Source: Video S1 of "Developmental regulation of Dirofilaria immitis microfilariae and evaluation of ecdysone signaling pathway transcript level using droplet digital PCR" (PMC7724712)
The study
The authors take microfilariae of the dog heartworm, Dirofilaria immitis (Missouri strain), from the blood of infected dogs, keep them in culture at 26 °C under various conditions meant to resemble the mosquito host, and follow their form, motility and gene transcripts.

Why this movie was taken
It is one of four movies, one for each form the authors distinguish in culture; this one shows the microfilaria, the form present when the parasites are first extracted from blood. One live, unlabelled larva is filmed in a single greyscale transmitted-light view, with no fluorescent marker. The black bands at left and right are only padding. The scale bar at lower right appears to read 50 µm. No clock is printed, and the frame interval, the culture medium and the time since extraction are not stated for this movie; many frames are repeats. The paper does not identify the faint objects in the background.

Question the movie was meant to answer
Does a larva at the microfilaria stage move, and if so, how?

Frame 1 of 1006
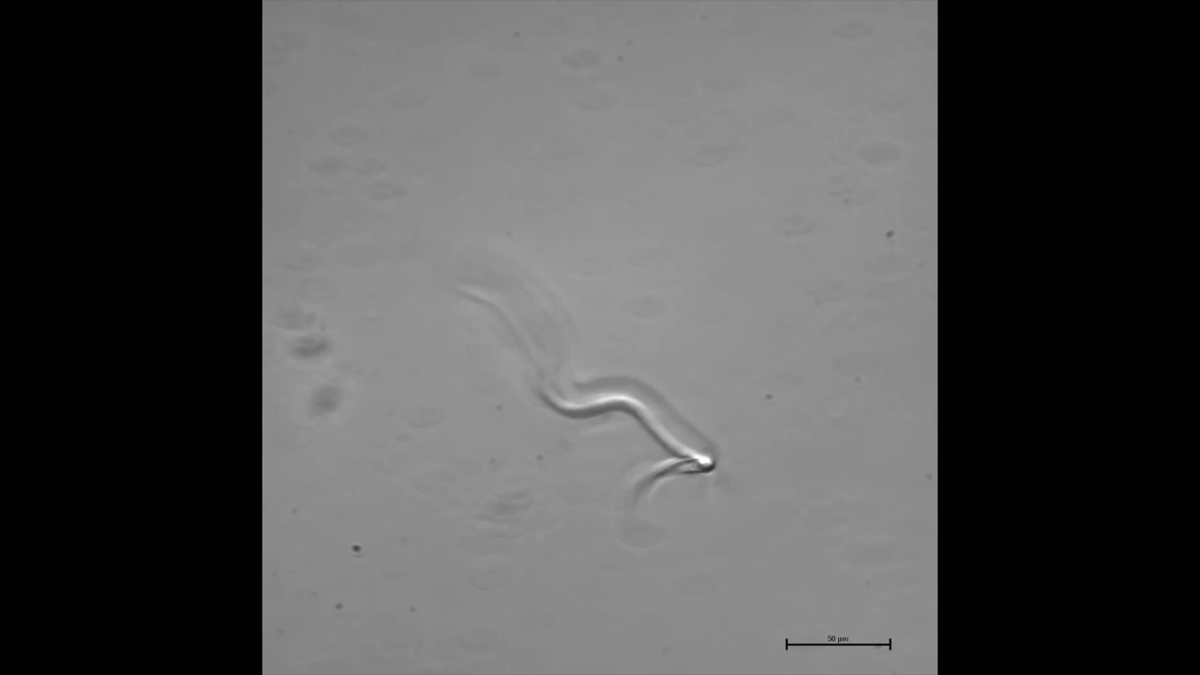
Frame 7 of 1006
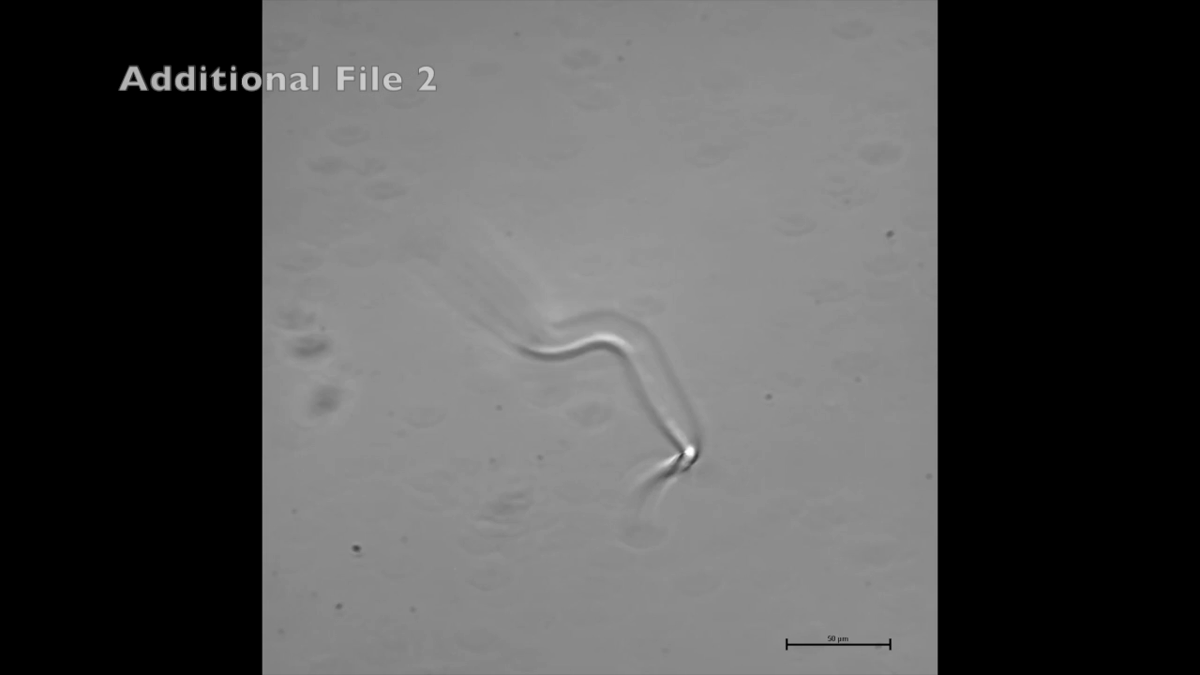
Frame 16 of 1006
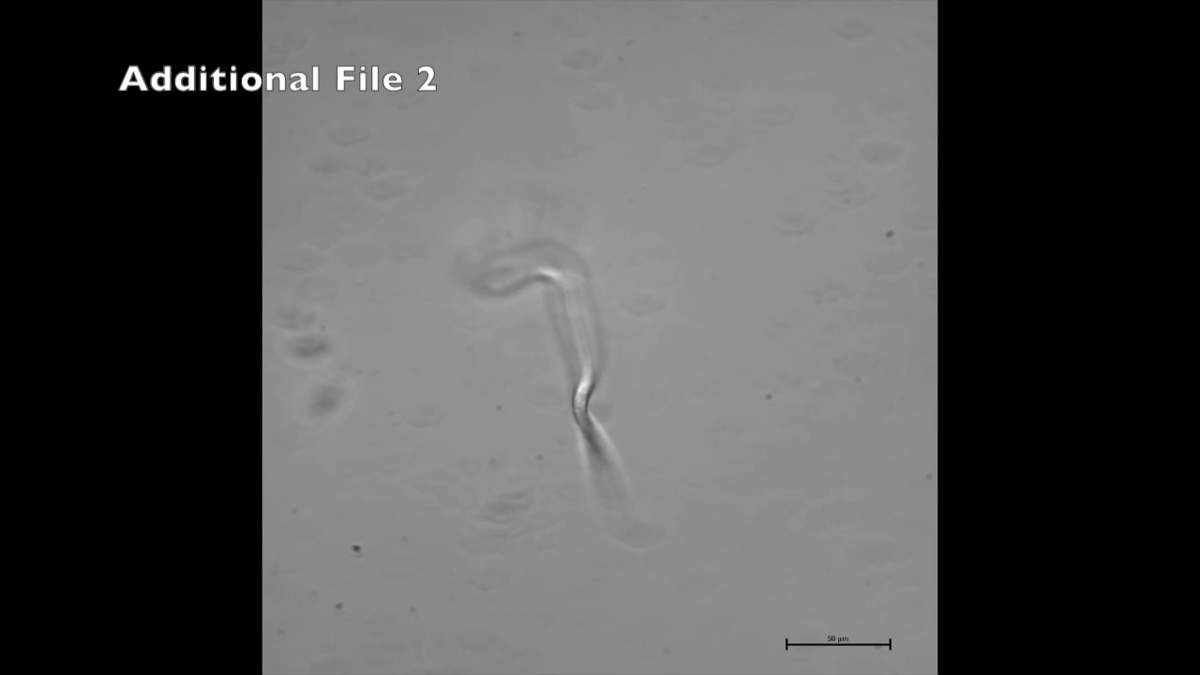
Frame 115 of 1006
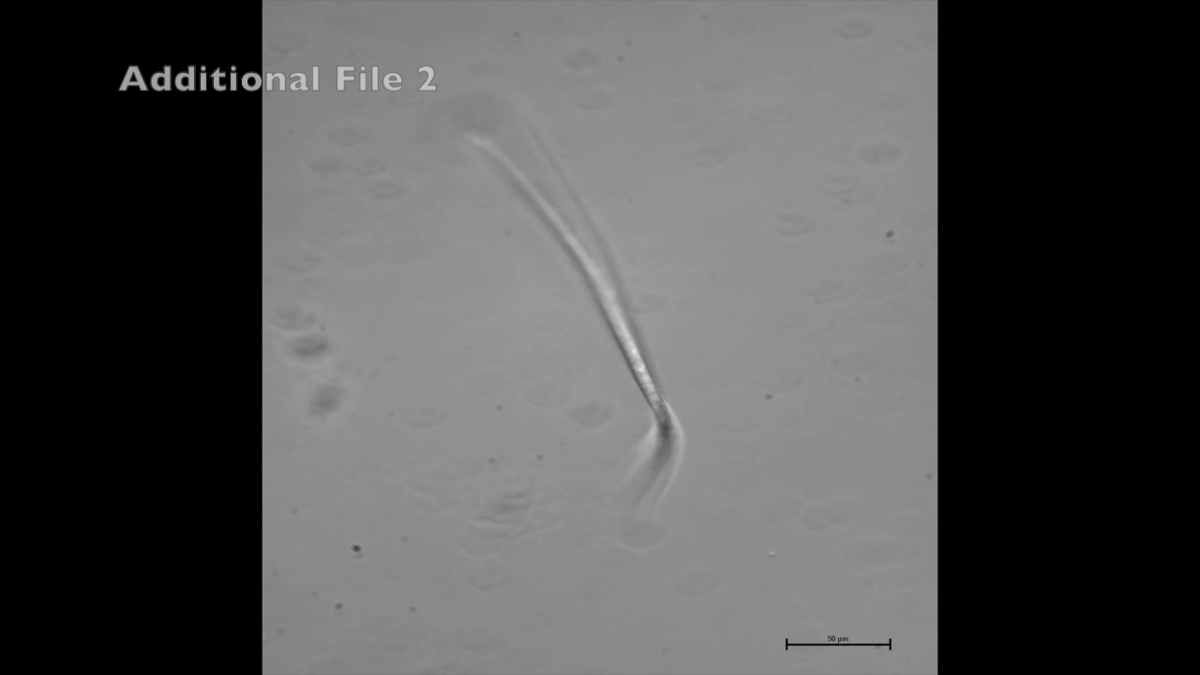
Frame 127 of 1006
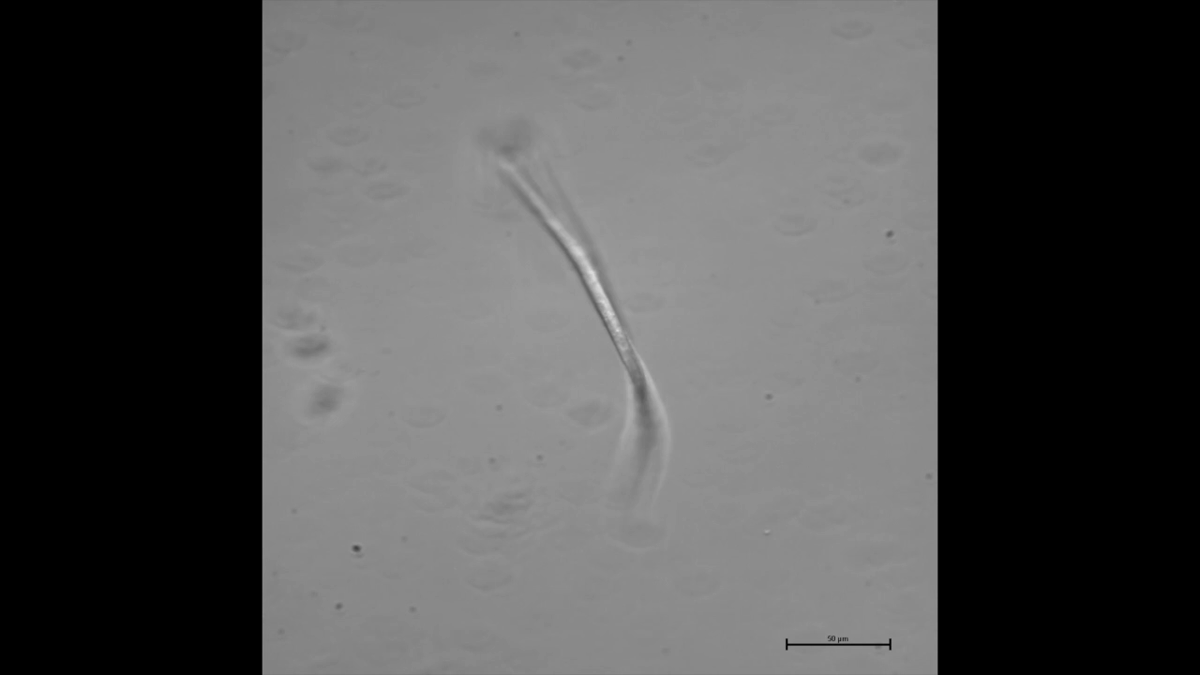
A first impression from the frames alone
The body end moves around a fixed point as if on a slender leash roughly 20 µm long. Seen: the visible end of the body is not glued in one place. It lies past the oval on one side in frame 517, with a thin strand running back. It lies on the opposite side in frames 682, 690 and 891, by about 20 µm on the scale bar, and in frame 489 a fine continuation leads from it. It also moves in and out of focus, yet never leaves this spot. Established: D. immitis microfilariae have a slender tapered tail and no sheath. Inference: the hold acts through a flexible filament, either the fine tail tip or an adhesive thread. A hold at the extreme tip would leave nearly the whole body free to thrash, and it explains the lack of net travel. An attachment used by the parasite itself would be new relative to the background, but chance sticking is simpler.

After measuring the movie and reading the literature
Heartworm larva thrashes while one end stays pinned
In one movie, a young dog-heartworm larva thrashes with its blunt end free while its other end, probably the fine tail, stays at one spot; the short leash the first reader saw is mostly the larva's own bent, out-of-focus rear, and the cause of the hold was not tested.

The claim was that one end of a heartworm microfilaria moves round a fixed point on a slender leash of about 20 µm. The hold is there; the leash is mostly the larva's own rear. What causes the hold was not testable, and the only other vigorous larva in the paper's movies is stationary by its opposite end.

One larva was examined. In 336 of 336 distinct decoded frames its body reaches the 25 µm disc round the faint oval, while equal discs just beyond are entered in 0 or 1. That measure alone does not locate the pivot, since discs further up the body score almost as high (335 and 329 of 336); the evidence is that the body never goes past this spot while the other end sweeps the field.

The 'visible end' is mostly a bend. In frames 885, 899 and 919 the rear continues out of focus into the oval. The bend moves along the body and lies 61-74 µm from the oval in frames 51, 203 and 261, so no 20 µm limit holds. The strand of frames 511-525 survives background subtraction, but followed frame by frame it merges into the outline of the defocused rear by 527-529, so I now think it more likely a fold of the blurred image than a filament.

The held end is probably the tail. The free end looks blunt in 9 of 10 chosen close-ups, whereas the tail is a whip in Figs 1a and 2a and in the pre-sausage larva. The tip itself is never in focus, and I could not measure a taper. Projected lengths to the oval, 244-269 µm in seven frames, sit at or a little above the paper's mean of 248±11 µm; a long thread is not needed, a short one is not excluded.

In the pre-sausage movie the blunt end stays put in 48 of 48 sampled frames and the tail swings free. Two stages are too sluggish to test. So nothing here shows a preference for the tail.

The paper mentions only serpentine movement, and Figs 1-4 and 7 show no attachment. One-ended attachment with beating is known in Brugia malayi, and damaged microfilariae of that species stick to plastic. What remains is one probable tail-held D. immitis larva, most simply explained by chance sticking after filtration and washing. The practical point is modest: this movie cannot show how this larva would travel when free.

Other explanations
(1) Head held, tail free: about 12%. For: this is what the pre-sausage larva does in 48/48 sampled frames. Against: no whip on the free end.
(2) Tail held through an added thread of mucus, DNA or adhesive: about 12%. For: length budget leaves room. Against: the strand is weak evidence.
(3) No hold, larva thrashing on the spot: about 6%. Against: 336/336 versus 0-1/336 beyond the spot.
These three and the main reading sum to 100%. Separate questions: the 511-525 strand is an optical fold or fringe rather than a filament, about 60%; the 681-695 and 885-895 lines are the bright edge of the folded rear, about 80%. Active versus passive holding cannot be told; passive sticking is simpler for a filtered, PBS-washed larva. Whether the oval is the anchor is also untested: many similar ovals lie in the field.

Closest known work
Nearest, opened: PMC5436873. Brugia malayi microfilariae attach to endothelial cells by one or both ends, anterior or posterior, and move side to side while bound; few L. sigmodontis do; damaged B. malayi microfilariae are stated to bind plastic. Same: one end held, rest beating. Differs: species, endothelial cells. What is left as new: only the species and the probable tail end, in one larva, on an unidentified surface.
PMC5951940 (opened): D. immitis microfilariae entrapped by dog neutrophil DNA traps; same species, but neutrophils added and no single-end hold in the passages read.
PMC5930665 (opened): Loa loa motility scale separates shaking on a spot from migration.
PMC5688452 (opened): D. immitis motility; my search words returned only the reference list.
PMC3598535 (not opened): size criteria for canine microfilariae.

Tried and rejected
Automatic pivot: the place nearest the body at the 90-95% level fell at (617,488), about 25 µm from the oval, and at the 100% level was spoiled by segmentation failures; disc occupancy also failed to single out the oval (335/336 further up the body). Strand lines in 519 and 889 are nearly parallel and give no sharp pivot. Width along frame 489 was fringe-dominated, so no taper. The strand followed frame by frame weakened as evidence for a filament. Tail panels for movie 3 failed to draw in a check and were redone in a check.

